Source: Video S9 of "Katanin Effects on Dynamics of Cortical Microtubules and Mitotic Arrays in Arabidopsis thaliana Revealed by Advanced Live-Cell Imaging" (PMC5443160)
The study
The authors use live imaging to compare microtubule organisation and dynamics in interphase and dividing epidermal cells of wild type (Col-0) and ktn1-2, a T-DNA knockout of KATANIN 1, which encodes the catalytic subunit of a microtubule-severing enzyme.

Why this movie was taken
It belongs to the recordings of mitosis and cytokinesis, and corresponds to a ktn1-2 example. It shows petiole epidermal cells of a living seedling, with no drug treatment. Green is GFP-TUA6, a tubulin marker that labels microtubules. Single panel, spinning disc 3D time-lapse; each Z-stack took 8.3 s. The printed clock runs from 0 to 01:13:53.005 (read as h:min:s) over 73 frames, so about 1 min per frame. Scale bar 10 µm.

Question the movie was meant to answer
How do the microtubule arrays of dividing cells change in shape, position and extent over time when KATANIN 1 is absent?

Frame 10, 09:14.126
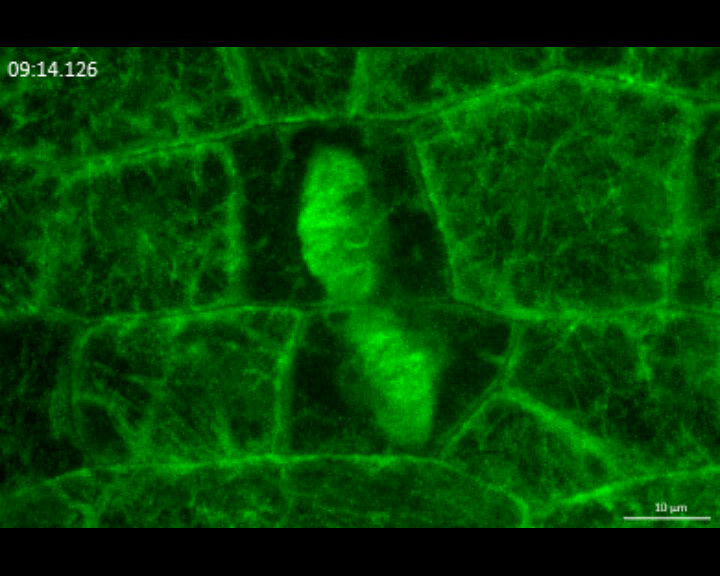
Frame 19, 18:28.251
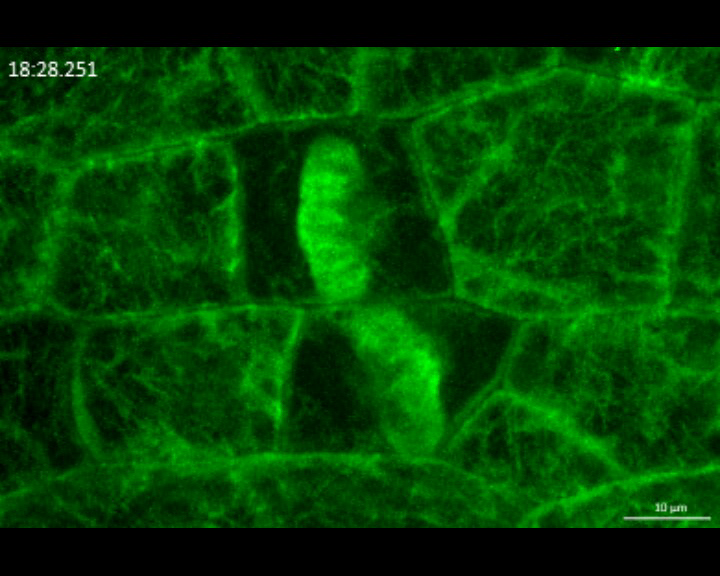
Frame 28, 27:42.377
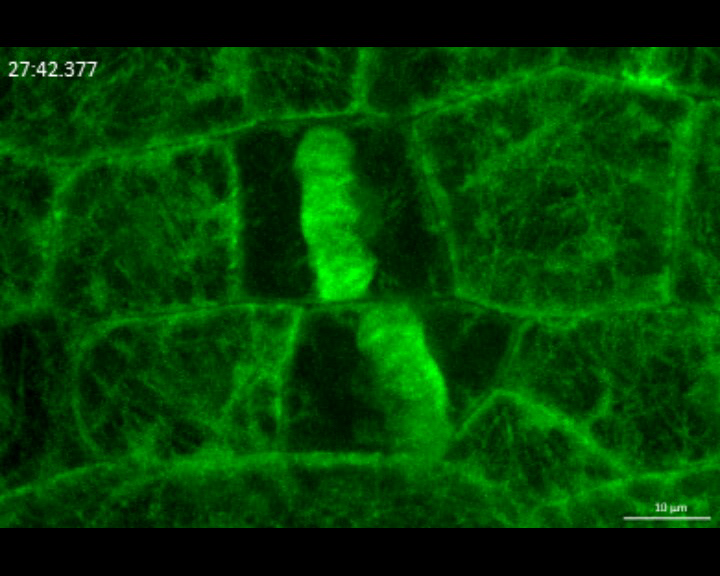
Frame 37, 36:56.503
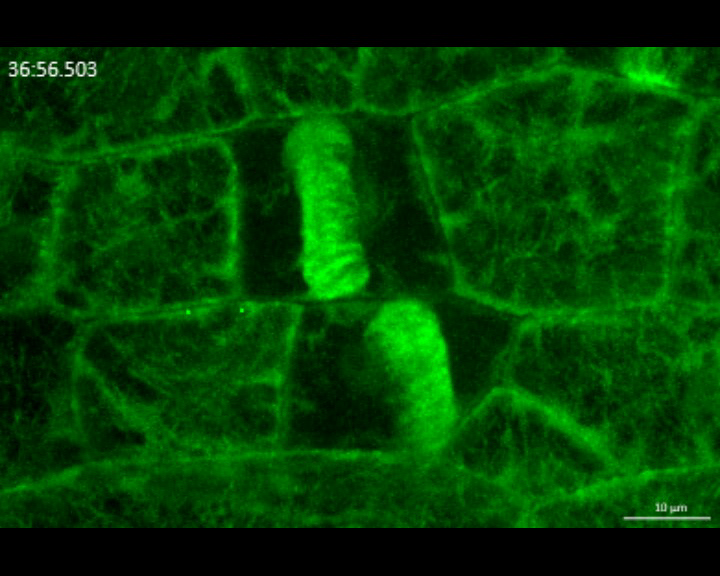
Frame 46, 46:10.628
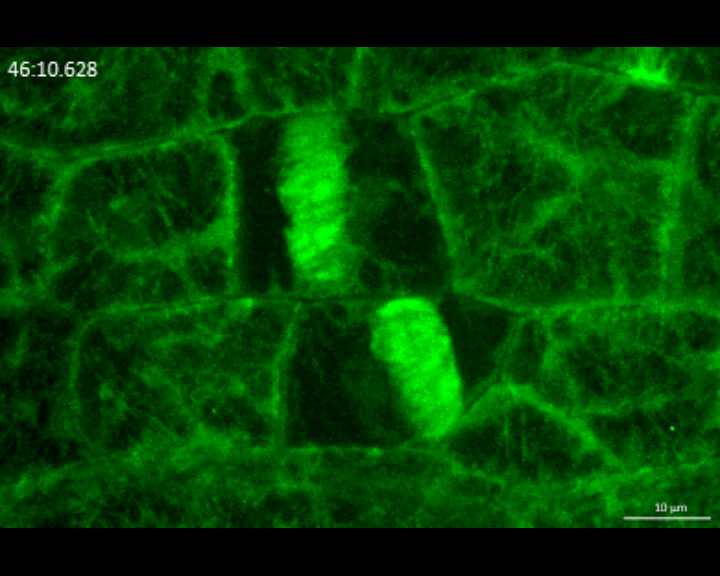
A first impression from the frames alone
Attachment sites of two facing phragmoplasts move apart during cytokinesis, as if avoiding a four-way junction. Seen: around frames 9-13 the tapered inner end of the lower array sits almost opposite the foot of the upper array. The lower inner end then shifts along the shared wall in one direction (clear by frames 33-40) while the upper one shifts slightly the other way. By the end, the upper stalk and the lower residual patch meet the wall several µm apart. Established: plant walls usually avoid four-way junctions, and the offset is generally attributed to division-site selection before mitosis. Inference: the plates may be correcting a near-aligned placement late, during expansion, without katanin. Tilted plates entering the focal view at different depths could give a similar shift.

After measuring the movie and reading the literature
Facing phragmoplast ends separate in one cell pair
In the one pair of neighbouring dividing plant cells filmed here, the ends of the wall-building arrays facing their shared wall went from about 3 to about 8 µm apart, but nothing shows that they were avoiding each other, and both finished near the middle of their own cells.

Two tests this question most needs, z-slices and a division-site marker, cannot be run from the files, and there is one facing pair (1 of 1). A third, sideways drift of isolated plates, was run and does not help my reading: 0 of 2 Col-0 plates and 0 of 1 ktn1-2 plate shifted by more than about 1.1 µm.

What is seen: two neighbouring ktn1-2 petiole cells build their new walls at the same time, on either side of a shared wall. With tissue drift removed and corners fixed to 1-3 px, the signal ends beside that wall are 2.8 µm apart in frames 1-13, 8.8 µm in frames 37-46 and 7.8 µm in frames 55-70, falling to 6.7-6.8 µm in the last two frames. Most of this is the lower end sliding 4 µm right. The paper's own 101-min panel shows the finished walls about 7 µm apart, so the final stagger is real.

Calling the moving points attachment sites is not justified. The early signal fades towards the wall, and a sharp lower end is there only from about frame 37, when the slide is nearly over.

Avoidance is not supported. In the one array where both ends could be measured, the end facing no plate moved 2.3 µm and the facing end 2.1 µm: the array moved as a body. Both facing ends (2 of 2) finish within about 0.7 µm of the middle of their own cell's stretch of shared wall, and those midpoints are 7.5 µm apart, so the stagger can arise without interaction. This is post hoc, and only the lower end clearly moves towards its midpoint; the upper array's body does not.

The paper reports that young ktn1-2 phragmoplasts are motile and that their motions are corrective until a margin is tethered, with an example in Fig. 10b. Fig. 8 shows single oblique phragmoplasts. Centroid-passing division planes are a published rule in embryos. The paper measures no facing pair.

I favour repositioning of whole arrays before firm wall contact (about 60%). A tilted plate coming into focus is the main rival (about 28%), and mutual avoidance is unlikely but not excluded (about 6-8%). The cause of the movement is untested, and the claim covers this pair only. Facing and isolated ktn1-2 and Col-0 plates, in full z-stacks with a division-site marker, would decide.

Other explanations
1. Optical: a tilted or curved 3D plate coming into view, about 28%. For: hazy early ends; the lower outer end loses texture while the inner end sharpens; z-processing of the video is unstated. Against: finished walls are truly staggered and two bands agree. The final offset is real; how much of the early one is apparent is untested without z-slices.

2. Late avoidance of the facing plate, about 8%. For: both ends move apart, the end state is staggered, and isolated plates in the opened movies (2 Col-0, 1 ktn1-2) show no comparable shift. Against: in the 1 of 2 arrays where both ends could be measured, the outer end moves as much as the facing one (2.3 against 2.1 µm), and later the foot steps back while the outer end does not. Opposite directions arise by chance in about a quarter of pairs (inference).

3. Stage drift or growth: excluded, corners within 1-3 px against a 35 px shift.

4. Array breakdown shifting the centroid, about 4% as main cause. Against for frames 1-40: both edges of the lower end move right together. It likely explains the upper step back after frame 46 and the lower one at frames 72-73.

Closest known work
Nearest opened: PMC5443160 (source). Same: young ktn1-2 phragmoplasts move correctively until a margin is tethered. Left as new: only the measured separation of two facing ends in one pair.

PMC6386405 (opened at keyword passages): Arabidopsis embryo division planes pass within about 0-1 µm of the mother-cell centroid. Same geometric idea as the end state; differs in tissue, genotype and absence of plate motion.

PMC7296145 (opened at keyword passages): oblique and shifted division planes in katanin root mutants; no facing-plate measurement in the passages read.

PMC13539979 (opened at keyword passages): division orientation in cambium independent of the PPB but dependent on the cortical zone and POKs; different cells, fixed tissue.

Not opened: PMC2116080 (Flanders 1990, avoidance of four-way junctions and cell geometry), seen only as a title in a reference list and not available. It is probably the nearest precedent for junction avoidance; content unchecked. PMC13615675 (abstract only): katanin and division positioning in maize.

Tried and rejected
A first wall tracker locked onto the bright arrays and gave false separations near zero; replaced by drift-predicted wall positions with corner checks. A drift script failed on an indexing error. Segmentation of the lower array leaks into the bottom wall in most frames from 17 on, so whether its outer end moved equally is untested. Top-corner detection was unreliable, so the upper array's outer end was not compared with a measured midpoint.

Corrections to my first version: the upper outer end moves more than the foot only late; at matched times the two are about equal. Video 6 was called unusable; re-measured against its finished wall it does give a sideways control, and that control went against my reading. 'Within 1.7 µm of its midpoint throughout' was slightly too tight (up to about 1.9 µm).

